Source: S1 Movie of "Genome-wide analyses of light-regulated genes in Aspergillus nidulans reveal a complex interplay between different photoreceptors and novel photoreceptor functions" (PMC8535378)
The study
The authors examine how the filamentous fungus Aspergillus nidulans responds to blue, red and far-red light, comparing wild type with strains lacking photoreceptors or a stress-signalling kinase. They also check whether illumination could act indirectly through reactive oxygen species (ROS).

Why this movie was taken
It belongs to the ROS tests. Hyphae were grown overnight in the dark on cover slips, incubated for 25 min with CellROX Orange, washed and mounted on a thin layer of agarose medium. The dye enters cells and fluoresces when oxidised by ROS; it is shown in orange on black. Blue light came from a halogen lamp with a blue filter, at a photon flux meant to simulate a clear summer day (probably 17 µmol photons per m2 per s). The strain is not stated, possibly wild type. A text card opens the file; then there is a single panel with a clock at lower right, apparently min:s. One picture every 20 s for 30 min. No scale given.

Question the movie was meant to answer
Does the ROS dye signal in hyphae change during blue illumination, and if so when, where and how?

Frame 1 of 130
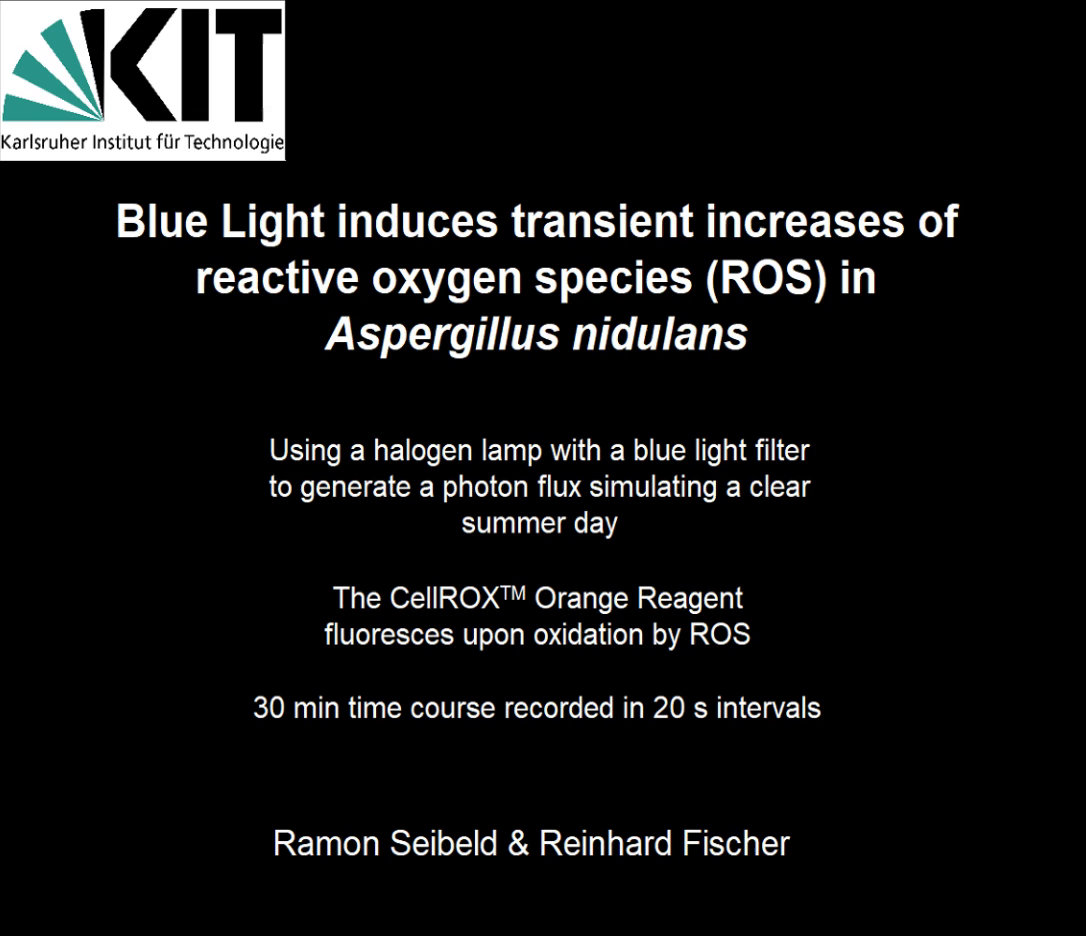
The system is the growing hypha of Aspergillus nidulans, a walled tube of multinucleate compartments divided by perforated septa, which extends at its tip as microtubules and actin deliver secretory vesicles there. Mitochondria along the tube leak superoxide during respiration, NADPH oxidases can make more, and superoxide dismutases, catalases and peroxiredoxins normally hold the level down. From other work, this fungus senses blue light through the flavin-binding LreA, with LreB, and red light through the phytochrome FphA, which signals partly through the stress kinase SakA (the Hog1 homologue). Because oxidants can also activate SakA, light could reach that pathway indirectly: flavins and porphyrins absorb blue light and can pass the energy to oxygen.

The experiment probes that route in dark-grown hyphae loaded with CellROX Orange. Oxidised dye is not readily reduced again, so its signal leans towards a cumulative record; a fall could mean dye loss, export or bleaching as well as less ROS. Light might also oxidise the dye directly.

No hypha is visible yet, only the text card, so the starting oxidation state is unknown. The card announces transient ROS increases, which is the authors' conclusion and still has to be checked against the cells.

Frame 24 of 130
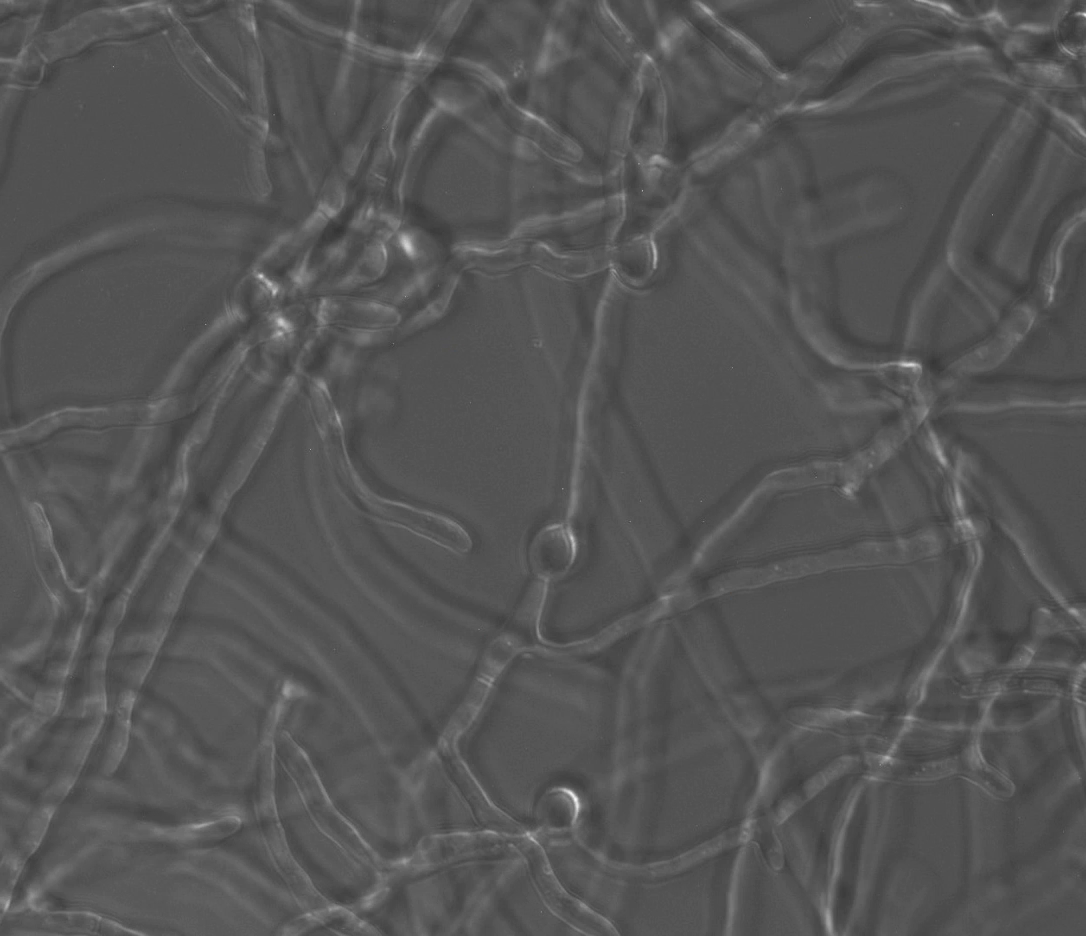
The colony is a young mycelium: swollen, rounded conidia have sent out germ tubes, and these have lengthened and branched into a network overnight. Transmitted light, where contrast comes from refraction by wall and cytoplasm rather than from the dye, shows several such round spore bodies still joined to hyphae, and a clump where many hyphae radiate from what are probably conidia that germinated together. Rounded free ends and short side branches are probably apices built for polarised growth, though a single view cannot show whether they are extending. Faint cross-lines in some tubes are probably septa.

The culture therefore mixes old spore bodies, mature compartments and young tips, which may differ in mitochondria, vacuoles, antioxidant capacity and dye uptake, so a response need not be uniform. Most hyphae look intact, without obvious widespread collapse, but this does not prove viability. Hyphae also lie at different depths, so out-of-focus ones would seem dimmer in fluorescence. Nothing here reports ROS yet, and no clock is shown.

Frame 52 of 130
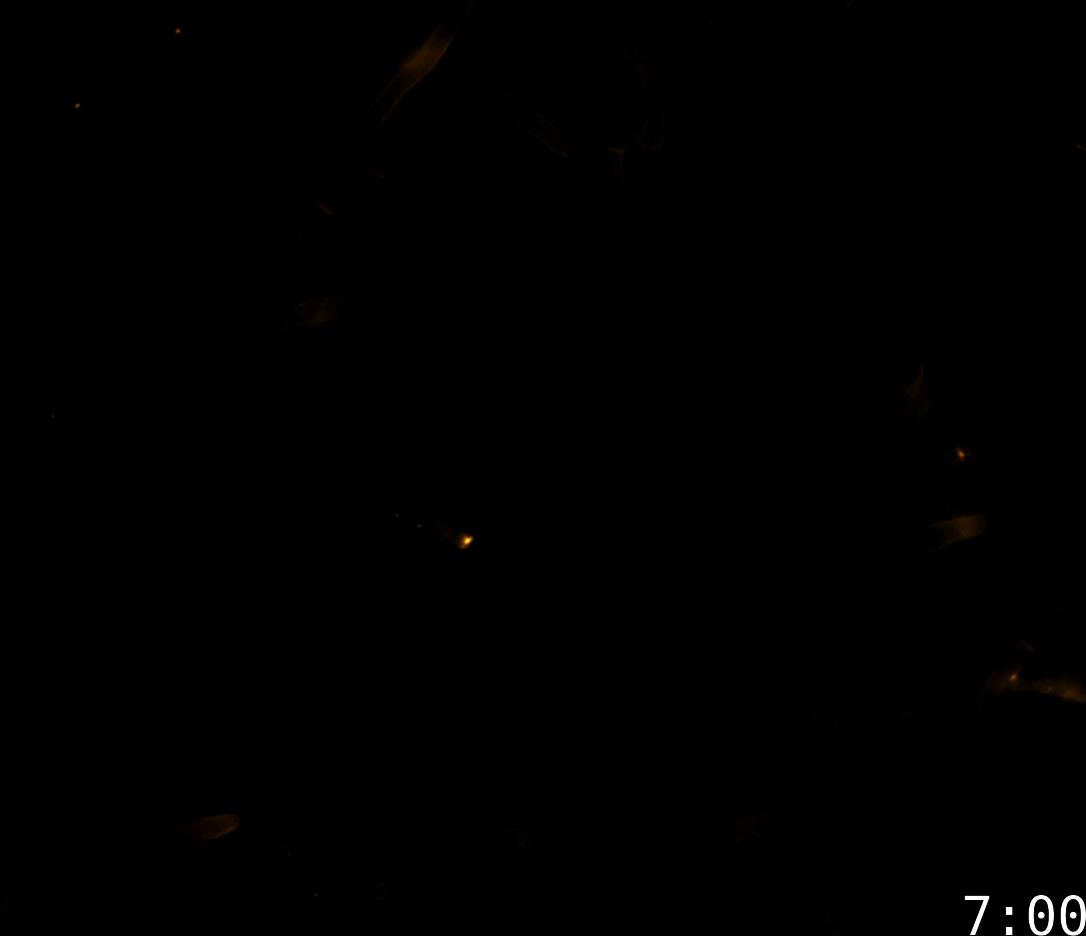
The mycelium has begun to accumulate oxidised CellROX from an almost signal-free start. At 0:00 the hyphae are black apart from a trace in a hypha at the right edge, so little oxidised dye was detectable when the series began. The first clear cellular signal is a spot at the rounded free end of the hypha curving away from the germination clump: it appears by 0:20, climbs steadily and reaches the top of the display range at 3:40, so it cannot report any further rise. One isolated speck outside the hyphae flares by 0:40 to 1:00 and halves by 3:00, so dye outside cells can change too.

Tubes follow only from about 5:00, when segments near the top and the right edge emerge and then brighten faster with each step. By 7:00 signal marks some segments and branch junctions, another free end, and narrow bands that coincide with the cross-lines noted earlier, supporting their reading as septa. Septal signal could be local oxidant or dye held by wall or membrane.

The early apical spot might reflect ROS made at the tip, for example by the NADPH oxidase NoxA known in this fungus, or by mitochondria; it could equally be damage or trapped dye, because most other free ends stay dark. A lag of about five minutes in the tubes could mean slow build-up, an antioxidant reserve being used up, or simply signal below the display floor. Without an unlit series, the rise cannot yet be assigned to light.

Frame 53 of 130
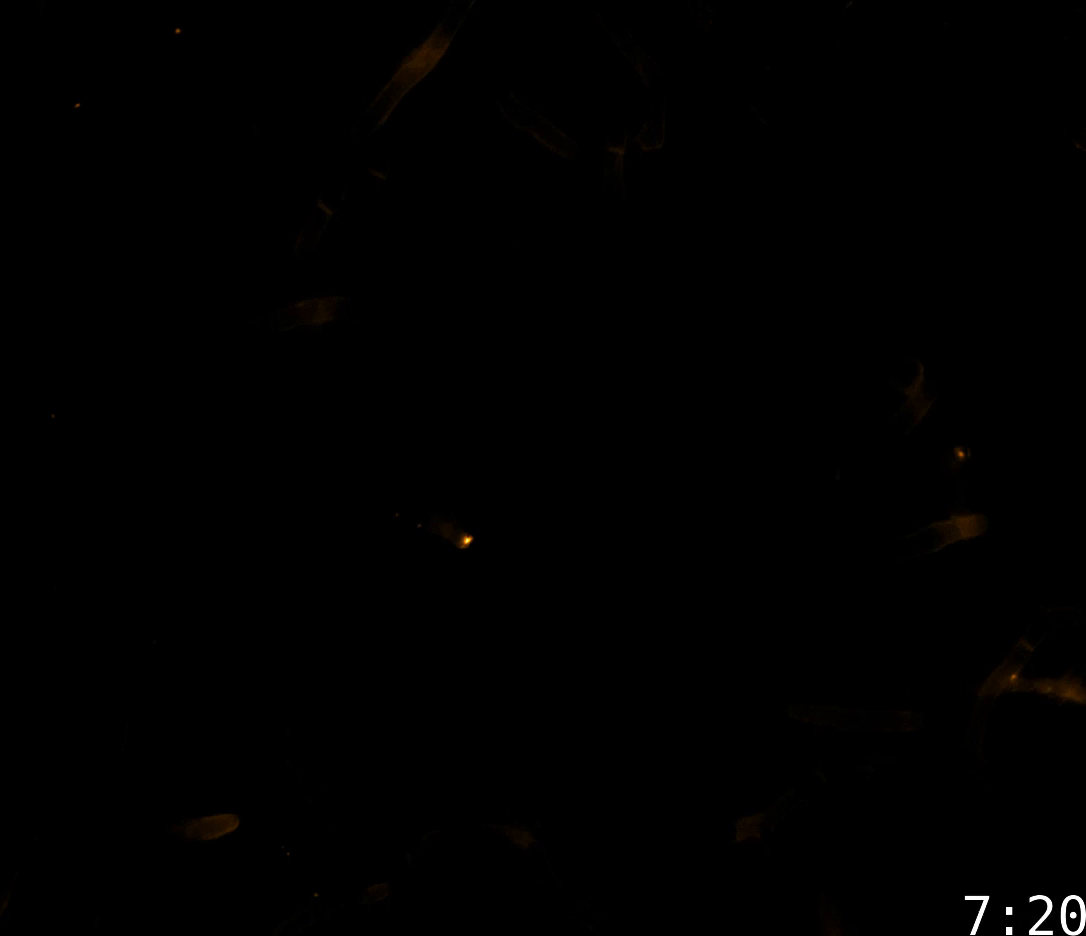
Oxidised CellROX keeps rising in many hyphae at once, and its summed signal grows by more than half in this 20 s step. Between 7:00 and 7:20 compartments that were almost dark become faintly outlined, including a tube below the branch junction and another branch of that junction, while the brightest free end shows more of its tube behind the tip. The spot at that apex is already at the top of the display range, so its apparent steadiness says nothing about ROS there.

Widely separated hyphae brighten together with no visible front, which argues against a signal spreading from one cell. Each compartment is probably responding on its own. Flavin photochemistry, mitochondrial leakage or existing NADPH oxidase are likelier sources on this time scale than new gene expression, and so is direct dye oxidation by light.

The signal is still faint, and the display floor hides much of it. The faint outlines suggest that the patchiness I described was partly a detection limit.

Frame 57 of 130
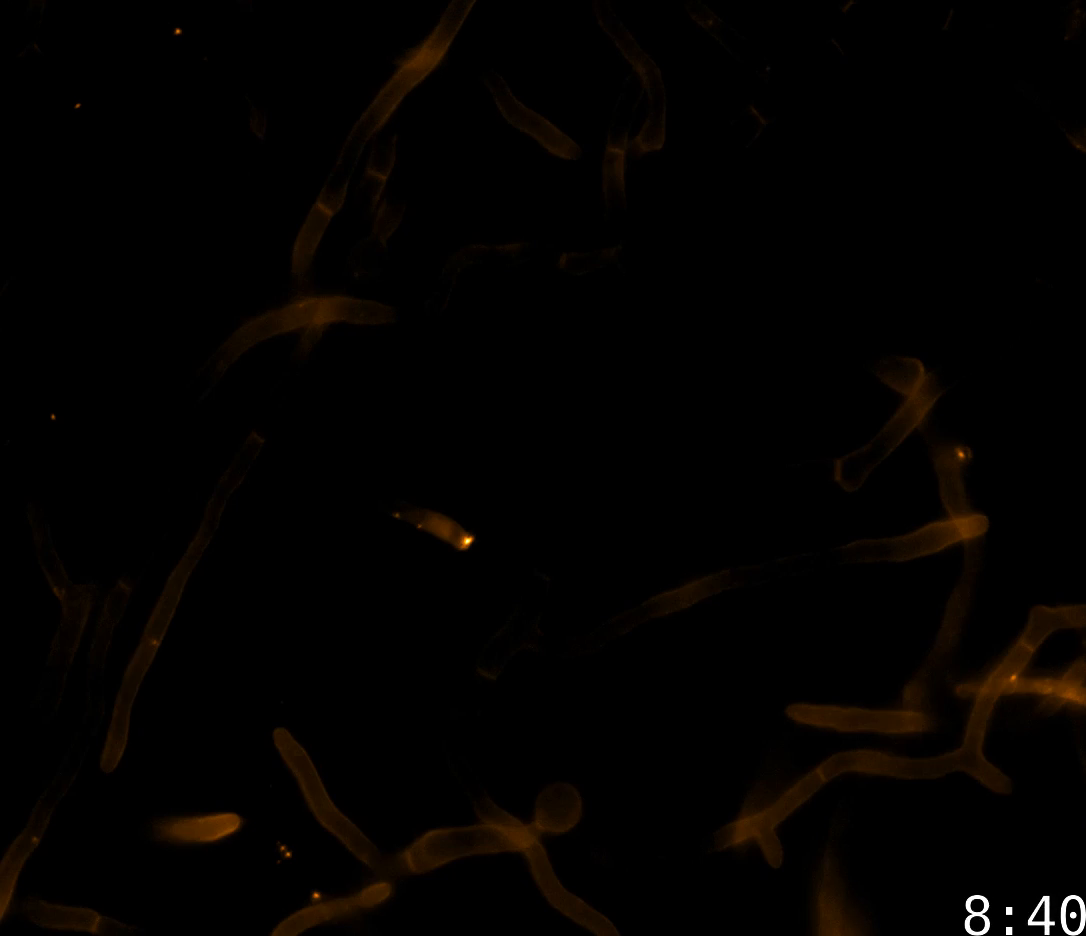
The hyphae are now accumulating oxidised CellROX in many parts of the mycelium, in a steep, sustained rise. The gain grows at every step to 8:40, and tubes that were dark or barely outlined now show most of their length, along with side branches, septa and a round spore body. Most of the small specks lying outside the labelled tubes brighten over the same minute, several of them more than doubling. Dye oxidised directly by light, or a general optical change, could therefore contribute to the hyphal signal.

Most compartments brighten along their visible length rather than from the tip backward. The bright free end takes part as well: the tube just behind its apex brightens several-fold, while the apical spot is clipped at the top of the display. An apical source may add to the signal there, but diffuse oxidation, perhaps from mitochondria or flavin photochemistry, fits the other tubes better. Some tubes show brighter margins, so membrane- or wall-associated dye may contribute, or vacuoles may exclude it.

Later-appearing hyphae may simply have crossed the detection limit later. Direct photo-oxidation and delayed dye uptake remain possible without a dark control.

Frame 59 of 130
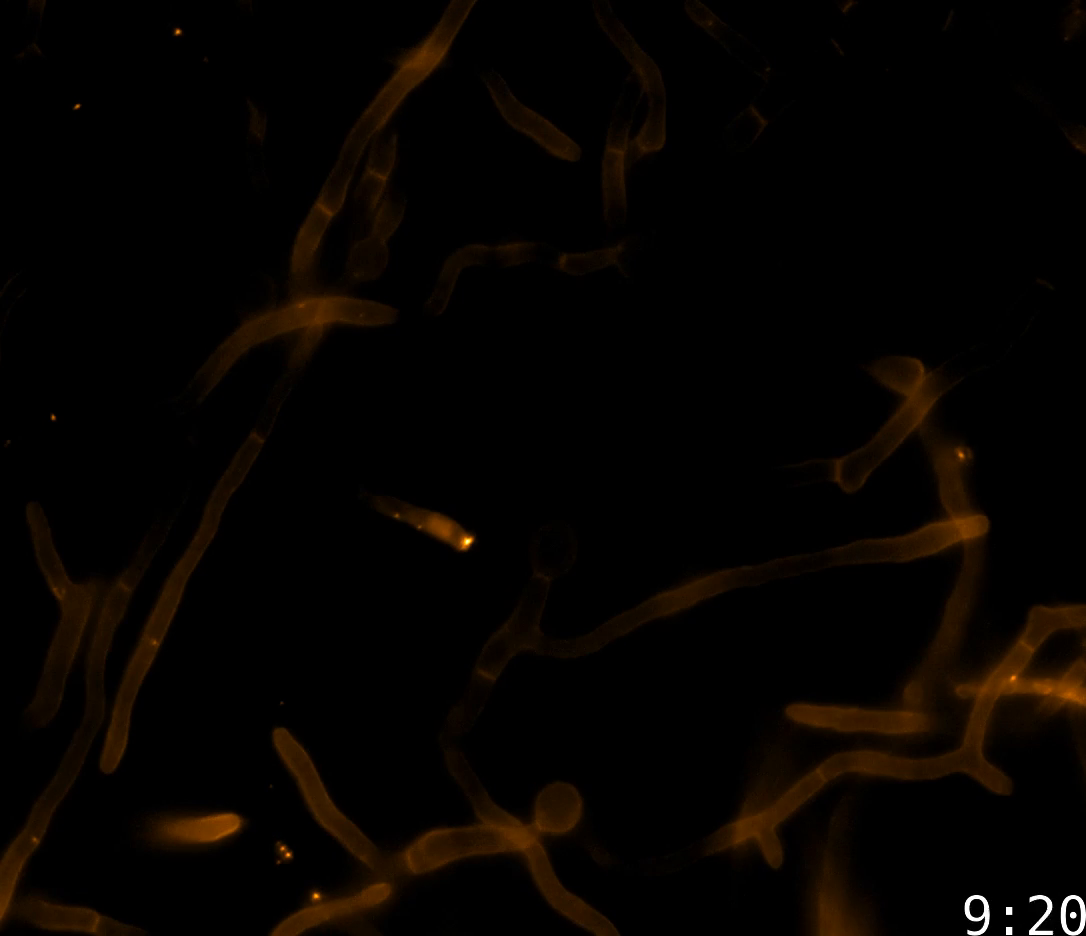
The mycelium is still accumulating oxidised CellROX, with no plateau or fall by 9:20, so only the rising half of any transient has been seen. Newly visible stretches are the most obvious change: the long hypha with a dark middle is now continuous to its branch junction, and that junction is linked to the tube leading to the lower round spore body. Tubes that were already bright gain at least as much signal, so the response is not confined to late or dim compartments.

The dark stretch lights along its length rather than by an advancing edge, so a rise everywhere crossing the detection limit, with differences in depth or dye load, explains it better than ROS travelling through septal pores. The brightest apical spot is at the display ceiling, and the specks outside the labelled tubes keep brightening with the hyphae.

One spore body near that junction appears only as a faint rim, whereas the lower one is filled. Its interior may be vacuolated, or dye at its envelope may simply have crossed detection first. Photo-oxidation of the dye remains possible.

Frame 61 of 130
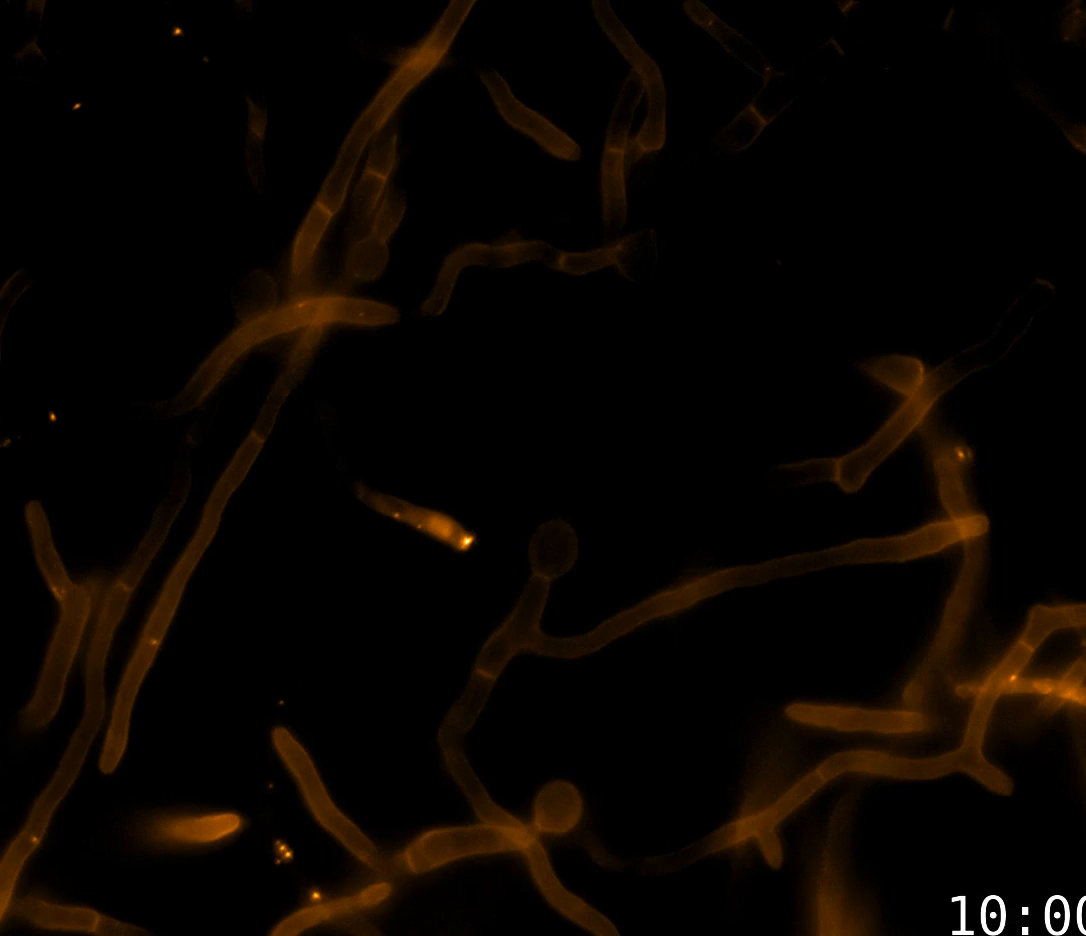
The mycelium is still accumulating oxidised CellROX up to 10:00, with no sign yet of a plateau or a fall. Bright tubes gain as much as dim ones or more, so nothing suggests that their dye is nearing its limit. The rise is easiest to notice where signal was absent: a thin tube now joins the lower spore body to the branched hypha beside it, and another spore body is just appearing near the crossing hyphae.

The spore body that was only a rim at 9:20 has filled in, so its interior was probably just below detection rather than vacuolated. Other dim compartments, such as the narrow branch at the right, still show margins with a dark lumen. Dye at the membrane or wall probably becomes detectable before the weaker cytoplasmic signal.

Behind the brightest tip, the tube emerges as faint, broken patches rather than an advancing edge, again favouring local oxidation over spread from the apex.

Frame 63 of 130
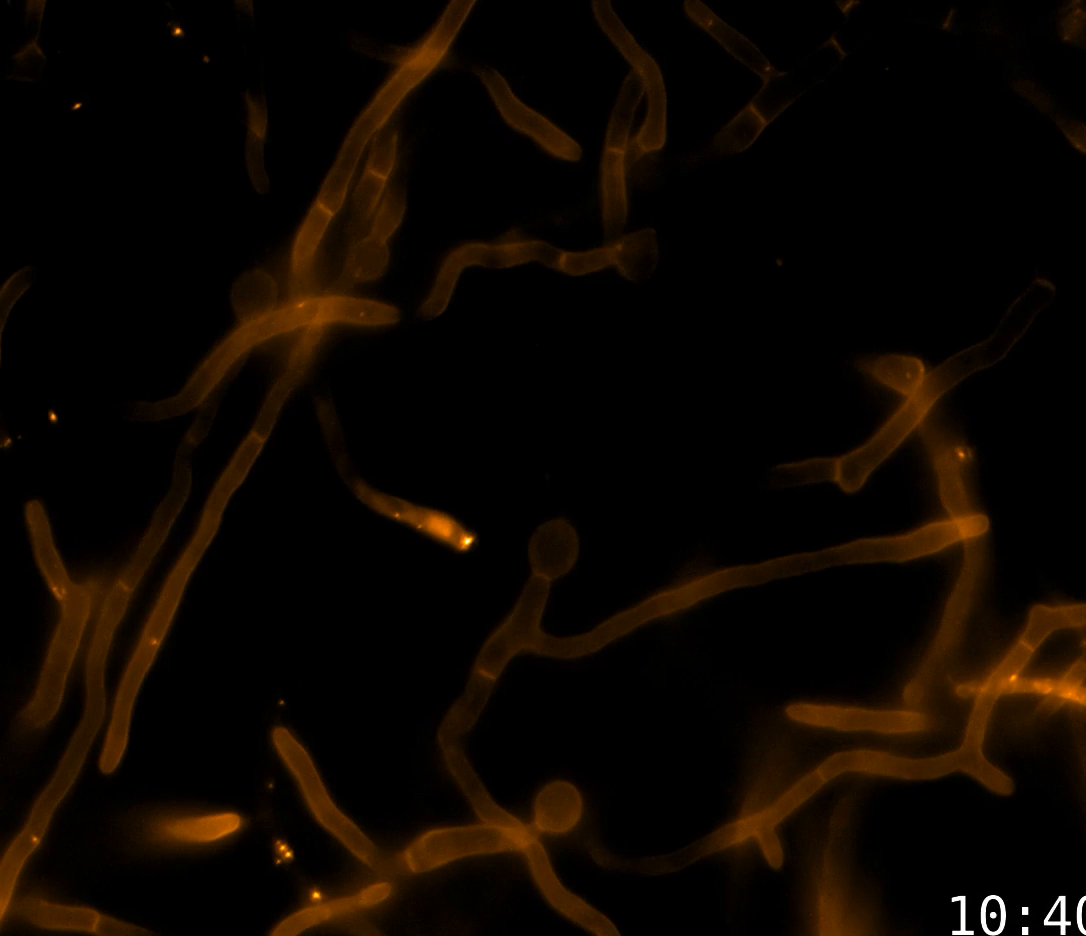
The hyphae are still accumulating oxidised CellROX at 10:40, with no fall yet. Tubes that were already bright continue to gain at least as much as dim ones, so the response has not begun to saturate. The narrow branch at the right, where mostly margins showed at 10:00, now has a faint lumen, supporting the idea that dye at the membrane or wall crosses detection first and the cytoplasm follows. Its far part, next to a bright septum, remains dark inside; vacuoles that exclude the dye could explain this. The spore body by the crossing hyphae also becomes clearer.

Behind the brightest tip, the broken patches have joined into a continuous tube, its distant part appearing without any front moving back from the apex. The tip stays far brighter than that tube. Small free molecules should even out over tens of micrometres within seconds to minutes, so the tip's dye is probably bound or held in organelles, or the end is a separately stressed or damaged compartment.

No free end visibly advances, though 40 s is too short to judge growth.

